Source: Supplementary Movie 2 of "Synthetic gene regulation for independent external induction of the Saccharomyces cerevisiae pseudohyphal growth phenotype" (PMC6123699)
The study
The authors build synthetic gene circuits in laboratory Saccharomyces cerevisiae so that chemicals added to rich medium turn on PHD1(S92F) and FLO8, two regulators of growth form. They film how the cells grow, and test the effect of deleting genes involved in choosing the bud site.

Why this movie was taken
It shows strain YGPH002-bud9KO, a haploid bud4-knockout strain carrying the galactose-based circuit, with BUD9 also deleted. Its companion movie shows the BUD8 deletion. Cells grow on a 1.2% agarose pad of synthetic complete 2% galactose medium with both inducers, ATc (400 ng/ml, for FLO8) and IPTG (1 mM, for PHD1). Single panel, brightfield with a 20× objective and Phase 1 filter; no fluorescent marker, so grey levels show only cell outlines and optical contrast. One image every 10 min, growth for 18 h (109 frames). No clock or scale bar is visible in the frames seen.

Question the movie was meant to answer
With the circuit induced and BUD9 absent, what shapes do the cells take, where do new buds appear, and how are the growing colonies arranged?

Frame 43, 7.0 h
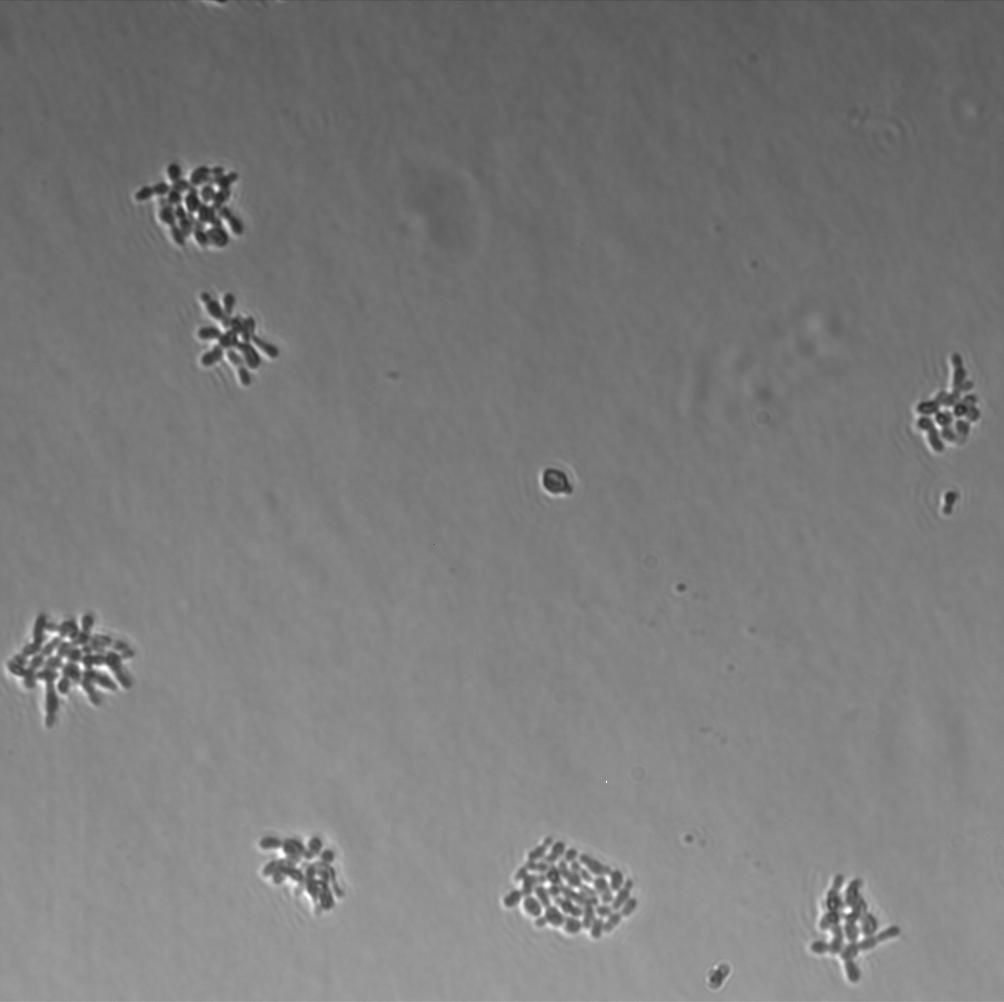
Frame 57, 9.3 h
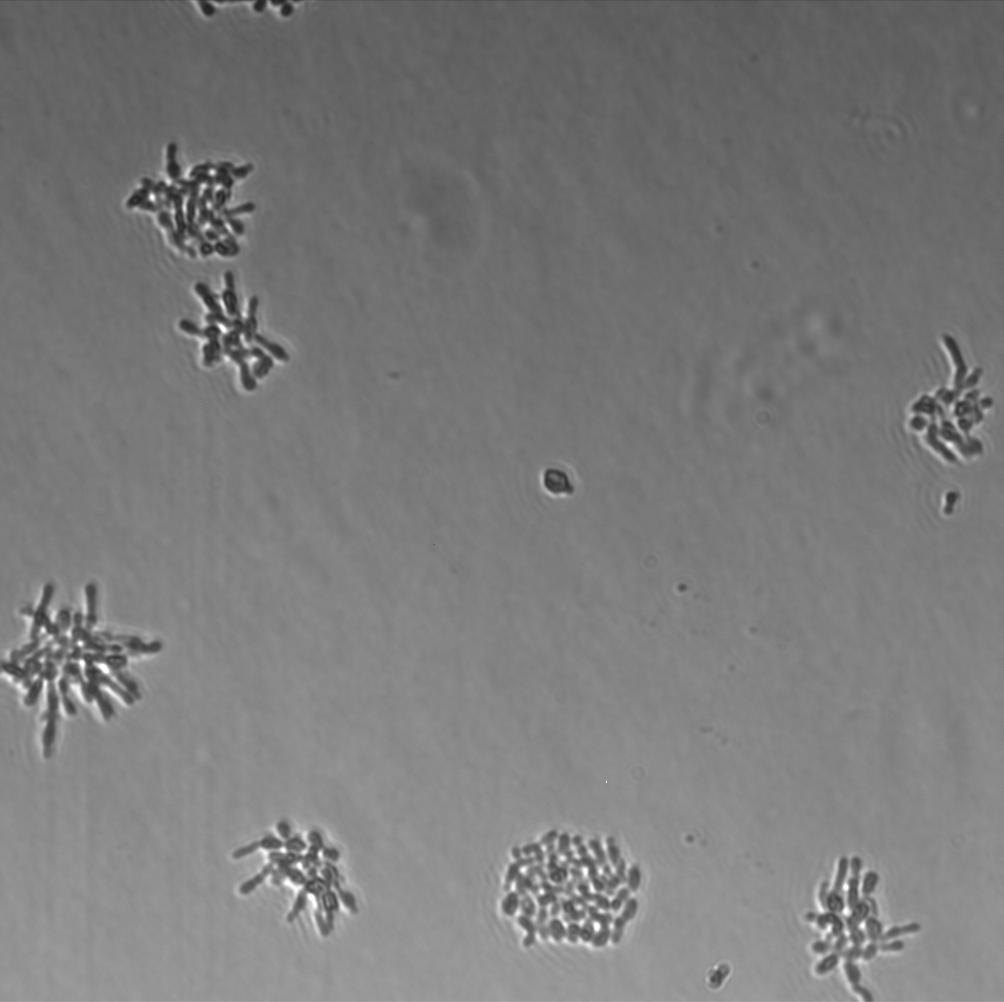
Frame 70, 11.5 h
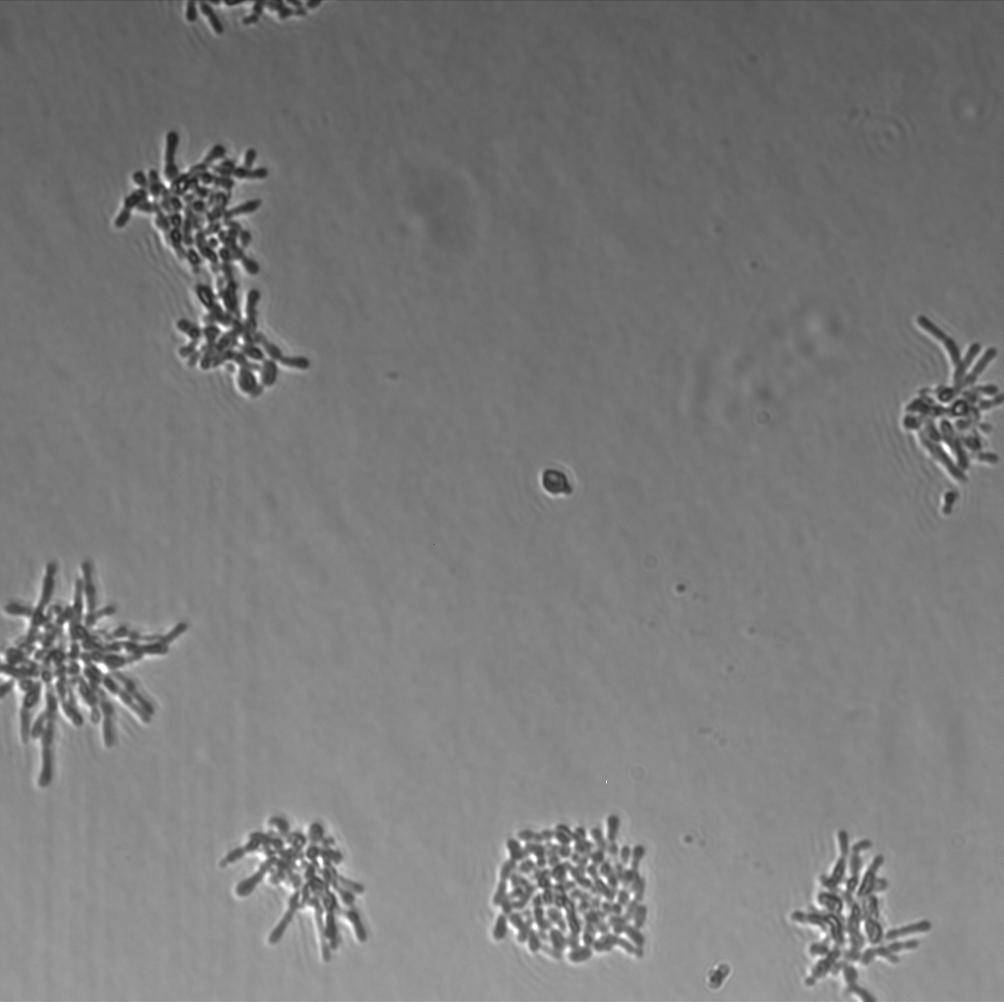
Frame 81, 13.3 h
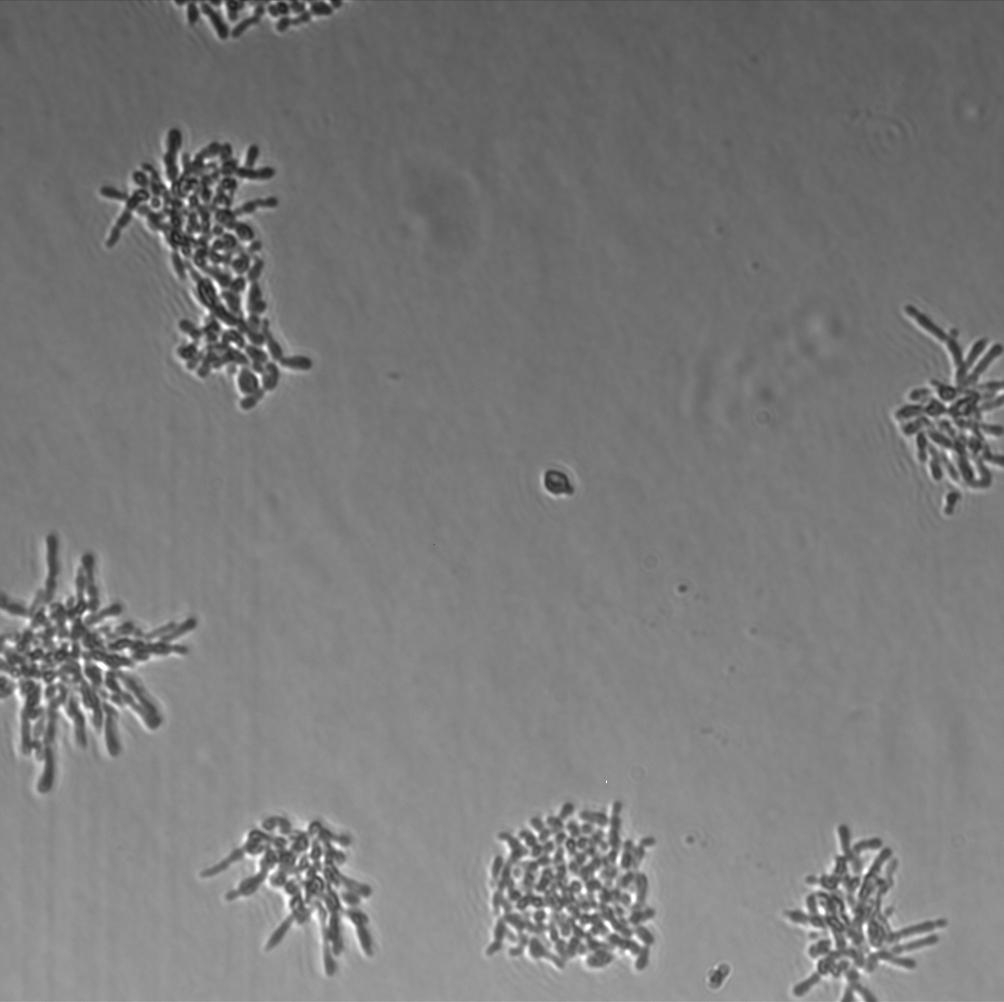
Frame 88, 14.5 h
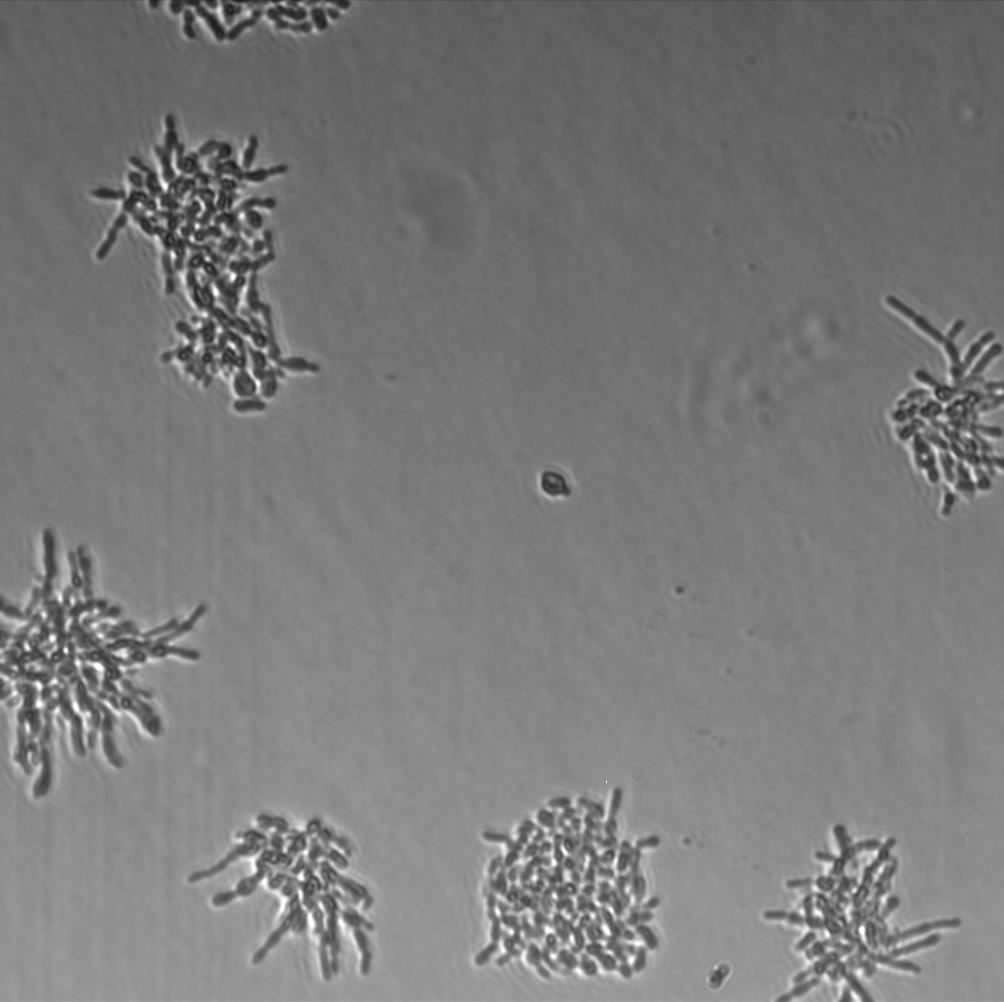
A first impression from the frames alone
One whole lineage stays a compact raft of ovals while its neighbours on the same pad form filaments. Seen: almost all cells in this colony stay short ovals for 18 h with open agar around them, apart from a few slender marginal cells, while similarly exposed colonies form radial arms. The notes estimate a similar area gain, so slow growth is an unlikely cause. Inference: the uniformity suggests a state already present in the founders and inherited since, such as a lost or mutated circuit part, a bistable low-output state, or easier cell separation. In compactness it resembles the BUD8-deletion colonies of the companion movie. It could therefore be a natural within-strain control, or a revertant that would bias any population measurement.

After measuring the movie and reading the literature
One yeast colony stays round as cells reshuffle
One of seven tracked sister yeast colonies, engineered to grow outward filaments, stayed round for roughly 12 hours although its edge cells were at first about as elongated as those of its neighbours, because they lay flat along the rim and kept shifting instead of forming stiff arms; the cause is untested.

What would settle the cause (regrowth, sequencing, reporters, many founders) cannot be done from this movie. What can be said is that 1 of 7 tracked BUD9-deletion colonies stays compact on a pad where its sisters make arms. At 16,000-19,000 px its circularity is 0.68, against 0.33-0.36 in the 4 sisters measurable at that size and 0.63-0.64 in 2 BUD8-deletion colonies. It grows as fast, about 24-fold in area against 19- to 25-fold, all lower bounds. There are no duplicate frames.

'Short ovals' is only partly right. At frames 35-58 rim cells have a median aspect ratio of 1.67, inside the sisters' 1.63-1.97 and above the BUD8 colonies' 1.39-1.42. At frames 81-109, however, they are less elongated than in all 4 sisters still measured (1.70 against 1.79-1.94; a check, coarse segmentation).

The clearest difference is how the cells lie. At frames 35-58 rim cells run along the edge (cos^2 0.26, interval 0.22-0.29), while those of 6 of 6 sisters (0.57-0.75) and 2 of 2 BUD8 colonies (0.62-0.63) point outward. Earlier, at frames 25-34, the raft (0.55) was within the sisters' range, and the BUD8 colonies were low (0.33 and 0.45, few cells). One cell is seen swinging flat in frames 31-34. The raft also deforms more, 0.61-0.70 px per 10 min against 0.33-0.46. This is sub-pixel, and one BUD8 colony comes close (0.48-0.62). From 11-14 h the raft protrudes cells again and circularity drops to about 0.5, so the state is not fixed for 18 h.

Weaker cohesion between cells would explain this, but it is inferred: necks are not resolved. Behind it may lie low regulator output, heritable FLO11 silencing (known in haploids, PMC2745563), a partial mutation, or a patch of pad that lets cells slide. A BUD8-like state is less likely.

Fig 5b shows only the left, strongly filamentous colony, and the text says filaments always extend outwards without colony counts. The paper's timer strain shows detachment before loss of elongation as expression falls; this is the nearest known result and makes the case less novel. What is new is one exception, its rim alignment, and the caution that a single cropped colony does not show how uniform the phenotype is.

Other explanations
Causes, sharing the remaining probability:
1) Local pad mechanics (looser contact or more fluid letting cells slide), about 30%. For: needs no genetics; the two BUD8 colonies on one pad also differ in sliding. Against: neighbours 260-290 px away are rigid. Not excluded; would need replicates.
2) Mutated or lost circuit part, about 10%. For: normal growth, late cells less elongated. Against: early elongation and returning protrusions, so at most partial. No reporter or sequence.
3) BUD8-like state or contaminating strain, about 5%. Against: at frames 35-58 BUD8 rim cells are shorter (aspect 1.4) and point outward (0.62), the raft the reverse. Weakened by the BUD8 colonies' low alignment at frames 25-34. Budding poles were not scored.
4) Delayed galactose induction, about 5%. In PMC5293160 uninduced cells do not keep up; the raft grew at the sisters' rate. Preculture of this experiment is not stated.
5) Larger founder group and crowding, about 5%. Raft starts at 1,707 px, but the left colony starts at 1,851 px and grows radial arms. One counterexample only.
Remaining about 5%: other.
Artefact: rejected for outline and alignment (same field and frames; arms and near-zero motion recovered in the sisters and the non-growing cell). The motion difference is sub-pixel and thus less secure.

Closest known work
NEAREST: PMC6123699 (opened, source). Same: timer-strain colonies fill in as filamentous cells detach, and later progeny become more oval. Different: there programmed by falling expression; here one of seven colonies under constant inducers. Left as new: the 1-of-7 exception itself and its tangential rim alignment.
PMC2745563 (opened, passages): FLO11 in haploids switches heritably between silenced and competent states, regulated among others by Flo8 and Phd1. Different: promoter reporters, no microcolony shape, no synthetic circuit.
PMC5293160 (opened, passages): variable GAL induction lag after glucose; predicts poor growth, not seen.
PMC13042299 (opened, passages): AMN1 or Rim101-pathway loss improves cell separation in wild strains. Different: selected mutants; S288C-type strains already have nonfunctional AMN1.
PMC11620580 (opened, passages): budding mode and filamentous colony shape, wide variation across experiments; wine strains, nitrogen limitation.
PMC5697893 (abstract in search only): model of budding pattern and colony form.

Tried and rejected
Opening-based arm fraction: too insensitive, near zero even in the left colony; replaced by circularity and angular profiles. First segmentation included halo fragments; repeated with a stricter threshold over pooled frames. Whole-colony correlation mixes rotation and expansion; replaced by local displacement with an affine fit. Segment counts per area did not differ consistently. BUD8-like state: disfavoured on alignment and aspect ratio at frames 35-58, with the early BUD8 alignment against a clean separation.

